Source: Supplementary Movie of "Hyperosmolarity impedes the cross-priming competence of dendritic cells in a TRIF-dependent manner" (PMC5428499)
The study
The authors grow mouse bone marrow-derived dendritic cells in normal medium (290 mOsm) or medium made hyperosmolar with added NaCl (370 or 450 mOsm), load them with the model antigen ovalbumin (OVA), and test how they take up and present it and how they activate antigen-specific CD8+ T cells.

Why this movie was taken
It belongs to the measurements of contact time between OVA-pulsed dendritic cells and T cells in vitro. It is a single panel with two fluorescent colours, red and green. The available text does not say which colour marks which cell type, nor which osmolarity this film shows; the larger red cells are probably the dendritic cells and the smaller green ones the T cells, but this is an inference. The printed clock runs from 00:00 to 01:58 h over 60 frames, so about 2 min per frame. No scale bar is visible and the pixel size is not given.

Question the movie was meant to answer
Do the two cell types come into contact, and how long does each contact last?

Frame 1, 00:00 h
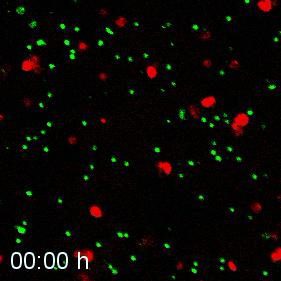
Two immune partners share this culture: large cells, probably OVA-pulsed dendritic cells, and smaller, more numerous cells, probably OVA-specific CD8+ T cells. I assign them by size and abundance, since the labels are not identified. Dendritic cells are known to take up ovalbumin, cut it into peptides and cross-present these on MHC class I, alongside costimulatory ligands and ICAM-1. A T cell crawls over the dendritic surface and samples it; if its receptor binds enough cognate peptide, calcium signalling tells it to stop, and LFA-1 adhesion stabilises a synapse that can last from many minutes to hours. Contact time therefore reflects both antigen display and adhesion, either of which hyperosmolar culture might alter.

At the start the population is mostly unengaged. Most T cells lie singly or in small groups, well away from any dendritic cell, so they have probably had little time to search. A few are already close: one sits against or very near the paired dendritic cells at right, with several more gathered nearby. Proximity in one frame cannot distinguish a synapse from chance settling. Dendritic cells are compact, some touching each other, with no dendrites resolved; the dimmer ones may be less loaded with dye or out of focus. Persistence over the next frames will be the test.

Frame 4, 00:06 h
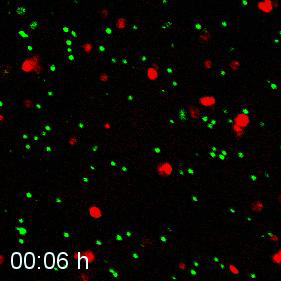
The T cells are searching unevenly, and few have engaged so far. One elongated T cell near the paired dendritic cells at upper left covers about two to three of its own lengths, steadily and without turning toward them, so it is probably crawling by actin-driven motility. Most others shift by about a diameter or less, perhaps because they are poorly polarised or weakly attached.

The best contact candidate is the T cell at the right-hand dendritic pair: it stays beside the larger cell throughout and ends closer to its upper edge. Six minutes of association is compatible with early synapse formation, but calcium and receptor signalling are not reported here, so stopping on antigen cannot be told from simple adhesion.

Elsewhere, a few nearby T cells draw into tighter groups with each other, possibly through LFA-1–ICAM-1 adhesion, which does not require antigen. The large dendritic cells mostly hold position, while a small cell with the same label moves and briefly elongates, so encounters may not depend on T-cell movement alone.

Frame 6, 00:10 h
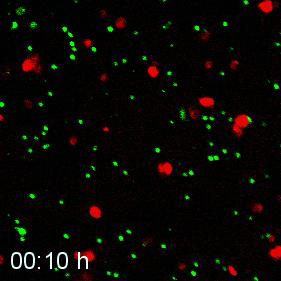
The T cell at the right-hand dendritic pair keeps contact while moving: it slides from the top of the larger cell to its upper-right flank, where the two now overlap. An association of about 10 minutes with continued travel looks more like scanning of the dendritic surface than an arrested synapse, although a T cell can shift before it stops, and drift or overlap in depth could contribute.

A second encounter is beginning at upper left, where a T cell closes steadily on a small dendritic cell and ends beside it. Nearby, another has edged closer to its neighbour. Both could be random search, since nothing here shows attraction.

The fast, elongated T cell has instead crawled away from the upper-left dendritic pair and rounded up, so proximity there did not lead to capture. Some T-cell groups, such as the foursome below the right-hand pair, reshuffle and loosen, which weakens my suggestion of firm T cell–T cell adhesion.

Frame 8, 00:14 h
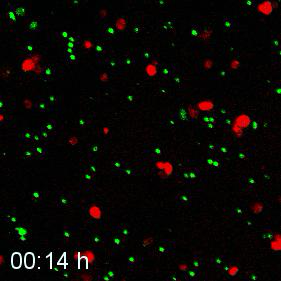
The T cell at the right-hand dendritic pair releases its partner, ending an association of about 10–12 minutes. It stretches away from the flank by 00:12, then rounds up with a narrow gap at 00:14. Sliding followed by departure fits scanning without a lasting stop, perhaps because receptor signalling or LFA-1 adhesion was too weak, although a thin, unlabelled membrane contact could remain.

The upper-left encounter is shorter still: the T cell remains beside the small dendritic cell at 00:12 but has moved off by 00:14. Both episodes show that touching alone does not capture a T cell; whether osmolarity contributes cannot be judged from this film alone.

Searching continues, as another T cell advances toward the upper-left dendritic pair. Dendritic cells also reposition: at lower right, a small one meets its larger neighbour, opening a gap from the T cells beside it. Partner movement can therefore end proximity too. The T cell beside the top-left dendritic cell stays close, making it a candidate for longer association.

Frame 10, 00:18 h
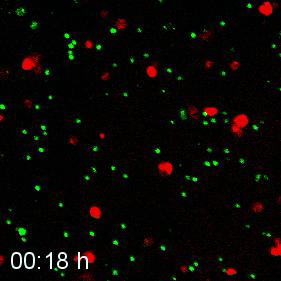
A new contact forms because both partners move. The dendritic cell left of the right-hand pair shifts toward the T-cell trio below it, while one T cell separates from the trio and closes in, overlapping the dendritic cell's lower edge by 00:18. This supports the idea that dendritic-cell movement also sets encounter rate. The contact is only about 2 minutes old, and the overlap could partly reflect stacking in depth.

Near the lower edge of the field, at right, a T cell abuts a dendritic cell by 00:16–00:18, and another narrows its gap to a smaller dendritic cell nearby. The first dendritic cell was already elongated; it swings its long axis round and shortens slightly rather than extending a new process toward the T cell. That is probably cortical actomyosin turning the cell body, and it need not be a response to the T cell.

The T cell beside the top-left dendritic cell now abuts it and keeps its place through 00:18, making it the stronger candidate for lasting adhesion. The T cell released from the right-hand pair stays detached, so that contact has ended. The one approaching the upper-left pair has stalled just short of it.

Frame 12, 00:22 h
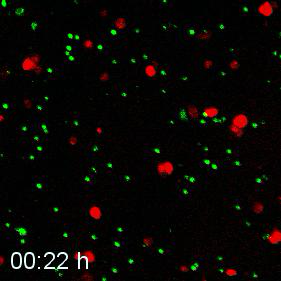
The most informative change is at the far right edge, where a dendritic cell brings itself to a T cell. By 00:20 its body moves up toward the T cell, and by 00:22 it abuts it while the T cell barely moves. The upward projection at 00:18 looked like a leading protrusion, but a dim dendritic cell stood in that spot beside this T cell until 00:12, so the projection may be that neighbour overlapping the brighter one. The approach itself is probably actomyosin-driven and not necessarily directed at the T cell, which was just as still before any of this.

Other contacts diverge. The T cell at the lower edge of the dendritic cell left of the right-hand pair stays associated, still overlapping at 00:22, so this contact has lasted at least 4 minutes. The one beside the top-left dendritic cell also holds, with a small shift along its underside. At the bottom edge, one T cell slips back from its dendritic cell by less than its own diameter and stays beside it, whereas the other joins a neighbouring T cell. The small upper-left dendritic cell also nears its former T-cell partner again at 00:20, then separates.

A T cell also advances toward the upper-central dendritic cell, without clearly touching it.

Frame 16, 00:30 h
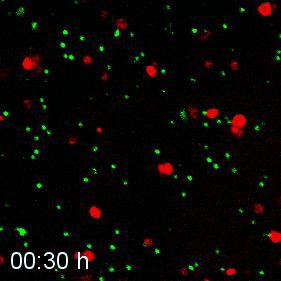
Two T cells now look retained rather than passing. The one at the dendritic cell left of the right-hand pair stays attached through every frame while sliding from the lower to the left edge, so the contact is about 12 minutes old. The one beneath the top-left dendritic cell also persists, and by 00:30 stretches toward it. That could be cytoskeletal remodelling against an adhesive surface, though without a signalling reporter I cannot call either a synapse. The T cell at the far-right-edge dendritic cell holds too, for about 8 minutes.

Another T cell from the former trio travels to the right-hand pair and reaches its left flank by 00:30, so that pair is being sampled again.

At upper left, a small dendritic cell travels several of its own widths or less past a T cell, nearly meets it at 00:28, then leaves it behind. The neighbouring T-cell cluster loosens, again arguing against firm T cell–T cell adhesion.

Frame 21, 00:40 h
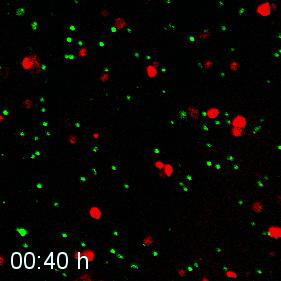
Some associations now outlast the passing encounters. The T cell at the dendritic cell left of the right-hand pair stays on its left flank throughout, bringing that contact to about 22 minutes. The one at the top-left dendritic cell rounds up again while sliding around its lower-left side, and the far-right-edge association persists at about 18 minutes. Antigen-dependent adhesion or antigen-independent LFA-1–ICAM-1 binding could produce such durations. At the far right edge a third reading is open: that T cell was equally still before the dendritic cell arrived, so its stillness is no sign of arrest. At upper left, the T cell that had stalled now reaches the dendritic pair.

The right-hand pair holds nobody for long. The T cell that reached its left flank at 00:30 has already drawn off by 00:32, and another approaches its right side, then retreats by 00:40. Two T cells below that pair touch near 00:36 and separate, so T cell–T cell contact is again transient.

The central dendritic body resolves progressively into two, probably neighbours losing contact rather than a division. A small upper-left dendritic cell, after little net movement, advances into the T-cell cluster in the last two minutes, creating new close encounters.

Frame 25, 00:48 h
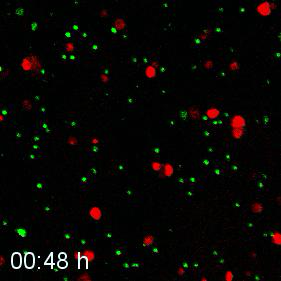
The longest-held T cells stay engaged. The one at the dendritic cell left of the right-hand pair slides from its left flank to its lower-left edge, so contact is now about 30 minutes. Sliding and long stay are compatible: human naive CD8 T cells can remain for hours on a stimulatory spot while still motile, without a stable synapse [PMC5775504]. The companion at the top-left dendritic cell barely shifts, and the far-right-edge association reaches about 26 minutes despite the dendritic cell shifting back and forth. Their overlap there at 00:46 could be close apposition or stacking. Adhesion is plausible in all three, but neither it nor antigen dependence is tested here.

Another association ends because the dendritic cell moves. Near the bottom edge, a T cell had stayed within about its own diameter of a dendritic cell for some 30 minutes; after 00:44 the dendritic cell turns and draws away, and by 00:48 a gap of about two T-cell diameters separates them.

The dendritic cell left of the right-hand pair also gathers company: a T cell from the gap between it and the pair moves in beside another under its lower edge, perhaps by chance in a crowded spot. At upper left, the small dendritic cell crosses the T-cell cluster without visibly capturing any. At upper right, a T cell closes on a dim dendritic cell, a new candidate contact. The central dendritic neighbours separate further.

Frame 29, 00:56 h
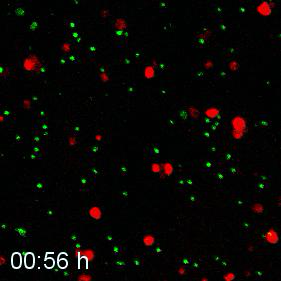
Long associations persist, but one begins to loosen. The T cell at the top-left dendritic cell slides from its lower-left side to its underside, at least 38 minutes into the contact, and a second, dimmer T cell moves in beside it. The first T cell at the dendritic cell left of the right-hand pair touches it until about 00:50, is separated by a narrow gap at 00:52, and only partly closes it again by 00:56. Unbroken contact there therefore lasted about 32–34 minutes. Meanwhile one neighbour spreads away below and another now sits against the lower-right edge. So crowding at a dendritic cell need not mean every T cell there is retained.

At the far right edge, after 00:50 the dendritic cell advances over a nearly stationary T cell, and their signals overlap on its upper side at about 34 minutes. This fits broad membrane apposition driven by the dendritic cell, but stacking, or uptake of T-cell material, cannot be excluded.

The T cell at the dim upper-right dendritic cell remains, as does the one at the upper-left pair (about 16 minutes). Two others drift away from the upper-central dendritic cell.

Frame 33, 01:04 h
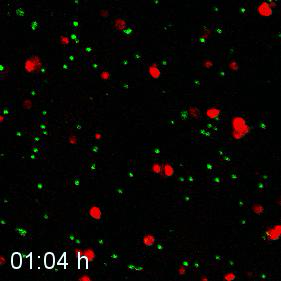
The longest contacts now start to differ in strength. At the far right edge, the dendritic cell pulls away, while T-cell signal stays at its trailing end. From 01:00 the dendritic cell draws out, and at 01:04 their signals still overlap, about 42 minutes into the association. Adhesion that resists dendritic-cell movement would explain this, but so would a fixed T cell lying under a mobile partner, since it sits where it did before contact. T-cell signal also reappears outside the body, which argues against complete uptake, though fragment transfer remains possible.

The long-held T cell at the dendritic cell left of the right-hand pair has let go: the gap is open by 00:58 and widens to more than a T-cell diameter by 01:04. Its association therefore lasted about 34–40 minutes. Another, dimmer T cell takes the dendritic cell's lower-right edge, touching it at 00:56 and again at 01:04, so partners exchange at the same dendritic cell.

At the top-left dendritic cell, the two T cells crowd together at its lower-right side. The long-held one stays recognisable as the brighter of the two, so its contact continues. The upper-left pair and the dim upper-right dendritic cell keep their T cells. The small upper-left dendritic cell is still close to a T cell in the cluster at 01:04.

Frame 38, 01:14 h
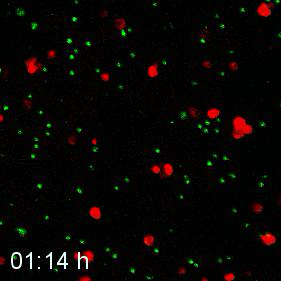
The most durable contacts now approach an hour. At the far right edge, the dendritic cell stops straining away and, after 01:10, moves inward and down past its T cell, which has barely moved. Their signals still overlap, now on the dendritic cell's upper-left side, about 52 minutes into the association. Staying together through this reversal fits adhesion, though a mobile dendritic cell lingering over a fixed T cell, or fragment transfer, would look similar.

At the top-left dendritic cell, the brighter, long-held T cell remains against the lower-right side, stretched at times, with the dimmer one just beyond it. One T cell has therefore been there for about 56 minutes. The dim upper-right dendritic cell and upper-left pair also keep theirs, and the second T cell at the dendritic cell left of the right-hand pair touches its lower edge in most frames, about 10 minutes after returning to it.

Turnover continues elsewhere. One small dendritic cell leaves the upper-left T-cell cluster and heads toward the pair, while another, left of centre, reaches a nearly stationary T cell by 01:08 and remains close. Near the bottom edge, T cells leave a small dendritic cell, so a long stay is not the default outcome.

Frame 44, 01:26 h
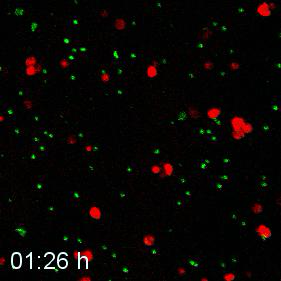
Even hour-long contacts prove reversible. At the top-left dendritic cell, the brighter T cell stretches, holds on until 01:16, detaches by 01:18, and crawls several of its own lengths away. Because it stayed brighter than its neighbour throughout, the contact can be credited to this one cell and lasted about 60 minutes. Its dimmer neighbour ends off the right side with a gap. The departing cell's elongation suggests polarity and actin-driven motility.

The far-right-edge dendritic cell stays with its T cell, now for about 64 minutes. It pulls outward until 01:22, then swings back and up, so overlap moves from its upper-left side to its lower edge while the T cell barely shifts. That fits adhesion through another reversal, but the T cell still lies within about one diameter of its place before contact, so a fixed T cell under a roaming partner remains possible.

The second T cell at the dendritic cell left of the right-hand pair stays against its lower edge until about 01:24. The dim upper-right dendritic cell has lost its T cell by 01:22. The upper-left pair keeps one, and its bright body resolves into two lobes, so it probably contains a third dendritic cell. The small dendritic cell that was heading toward that pair turns back to the T-cell cluster and comes against a T cell at 01:24–01:26.

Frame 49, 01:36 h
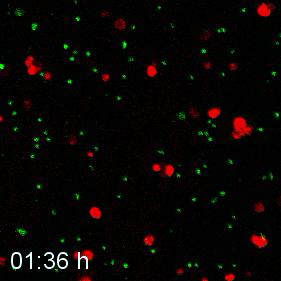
The far-right-edge dendritic cell now moves back and forth around its T cell, and their association reaches about 74 minutes. The dendritic cell swings inward until 01:32, crosses back outward by 01:34, then drops below, leaving the T cell at its upper edge. During the inward swing the T-cell signal shifts by about one T-cell diameter in the same direction. A modest pull by an adhesive link would explain that shift, with actomyosin moving the dendritic body around it, although partial covering of the T cell could also displace its visible part. The T cell may itself be anchored to the substrate, since it was as still before contact, and the film cannot show whether its receptor is signalling.

At upper left, the small dendritic cell abandons the T-cell cluster after 01:32 and travels quickly to the dendritic pair, leaving their T cell (about 56 minutes there) lying between old and new partners. It could now sample both, though closeness does not prove two contacts.

The T cell released from the top-left dendritic cell has turned and is crawling back toward it. Another edges slowly toward the central dendritic cells, a new candidate. Below the right-hand pair, two T cells bunch together and part again by 01:36, so T cell–T cell adhesion remains brief.

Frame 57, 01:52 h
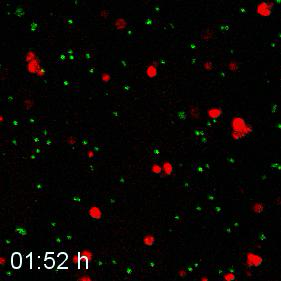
The longest association followed here ends because the dendritic cell leaves. At the far right edge, the dendritic cell swings outward by 01:42 with the T cell at its upper-left side, touching it or separated by a narrow gap through 01:48. By 01:50 it has dropped away, and the gap is wider at 01:52, so the association lasted about 84–88 minutes. The T cell keeps its own label, which argues against engulfment. It also stays put, as it did before this dendritic cell reached it, so its stillness does not report contact-induced arrest; substrate anchorage, or a poorly motile or dying cell, would also explain it. If there was adhesion, dendritic traction probably broke it, but repeated stacking over a stationary T cell could explain part of the overlap.

At the top-left dendritic cell, the T cell that left at 01:18 comes back. It passes close along the lower-right side by 01:42, meets the dimmer T cell there at 01:42–01:44, then crawls away. A previous hour-long contact did not recapture it.

At upper left, the small dendritic cell merges visually with the pair. Their T cell lies between them at 01:42, then overlaps the newcomer's outer end by 01:50, about 72 minutes into the association, so it may have passed to the new partner. Elsewhere, a T cell beside the central dendritic cells backs away, and two T cells below the right-hand pair touch and separate again.

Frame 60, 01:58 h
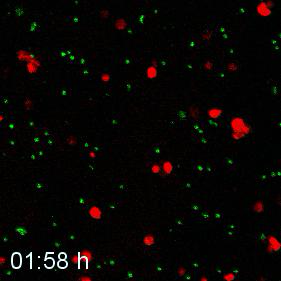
A dendritic cell reappears beside the far-right-edge T cell at 01:58, so that association may be interrupted rather than over. The original partner moves on inward, below the T cell, until 01:56. In the next 2 minutes a cell of similar size and brightness stands less than one T-cell diameter from it, while the old position is empty. If it is the same cell, it covered more than two of its own lengths, about two and a half times its largest earlier step. Fast amoeboid migration could do this, but a different dendritic cell entering from beyond the edge is also possible. Neighbouring cells hold their positions, which argues against stage drift, and the T cell hardly moves. A narrow gap remains, so renewed contact is not shown.

At upper left, the dendritic cells start to separate after 01:54, and the upper one stretches outward while T-cell signal lies near their junction. If this is the same T cell, its association is about 78 minutes.

Elsewhere, a T cell elongates, crawls past a neighbour and rounds up. The film therefore ends with mixed brief and long associations; without the osmolarity or signalling data, it cannot explain the differences.

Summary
Antigen-specific CD8+ T cells are known to sample peptide–MHC on dendritic cells by crawling over them. Receptor signalling and integrin adhesion can then turn a passing touch into a lasting synapse, although naive CD8 T cells can also stay for hours while still motile [PMC5775504]. Here the smaller cells, probably T cells, began mostly unengaged. The T cell at the right-hand dendritic pair slid along its partner and left by 00:12–00:14. From about 00:16–00:22 longer associations formed. One at the dendritic cell left of that pair loosened from 00:52 and was over by 00:58, and a second T cell then took its place. One T cell, recognisable by its brightness, stayed at the top-left dendritic cell until 01:16, left, and passed by again at about 01:42 without being recaptured. At the far right edge, a mobile dendritic cell stayed with a nearly stationary T cell until about 01:46–01:50; a dendritic cell, perhaps the same one, was close again at 01:58. A T cell reached the upper-left pair by 00:40 and probably remained to the end. Both partners' movement made and broke contacts, with no progression to stable pairing: about 3–6 of some 80 T cells lay beside a dendritic cell at any time, no more than shuffled positions predict (about 7).

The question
The movie answers this partly. The two cell types come into apparent contact, and durations vary widely: about 2 minutes at a small upper-left dendritic cell (00:10–00:12), 10–12 minutes at the right-hand pair (touching only from 00:06), about 30 minutes at a bottom-edge dendritic cell (00:14–00:44, with narrow gaps) and at the dim upper-right one (until 01:18–01:22), 34–40 minutes left of the pair (from 00:18), about 60 minutes for one T cell at the top-left dendritic cell, and 84–88 minutes at the far right edge (from 00:22). The upper-left association, about 78 minutes, was unfinished at 01:58. The longest value is weak evidence for a synapse, because that T cell was as still before contact as during it. Cognate T cells typically move more slowly and spend more time with dendritic cells [PMC8752671]; here T cells moved about a third of their diameter per 2 minutes whether beside a dendritic cell or away from one. Overlap in depth, 2-minute sampling, identity swaps and T-cell label that fades to under half limit precision. The film shows neither antigen dependence nor an osmolarity effect.

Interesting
1. Dendritic cells with the same label differ in motility: small ones at upper left and the far-right-edge cell travel, while several large ones barely move. They could differ in maturation, attachment or viability. The difference is clear; its cause is unknown. Tracking with CD86, CCR7 and viability markers would test this.

2. T cells stay crowded around the dendritic cell left of the right-hand pair even after its first long contact ends, whereas the large, bright dendritic cell at lower left never has one clearly attached. Local chemokine or antigen differences could explain this, but T cells were already dense at the first site at the start, and contacts overall do not exceed chance, so starting density is the simpler explanation. Unpulsed dendritic cells and chemokine-receptor blockade would test it.

3. Dendritic cells regroup: the central body resolves into two by 00:48, the right-hand pair has a third lobe by 01:14, and the upper-left pair's bright body resolves into two by 01:26 before a small cell joins it. Reversible dendritic-cell adhesion could pool T-cell encounters. Regrouping is fairly likely, its function speculative. Membrane labelling in three dimensions, with ICAM-1/LFA-1 blockade, would test it.

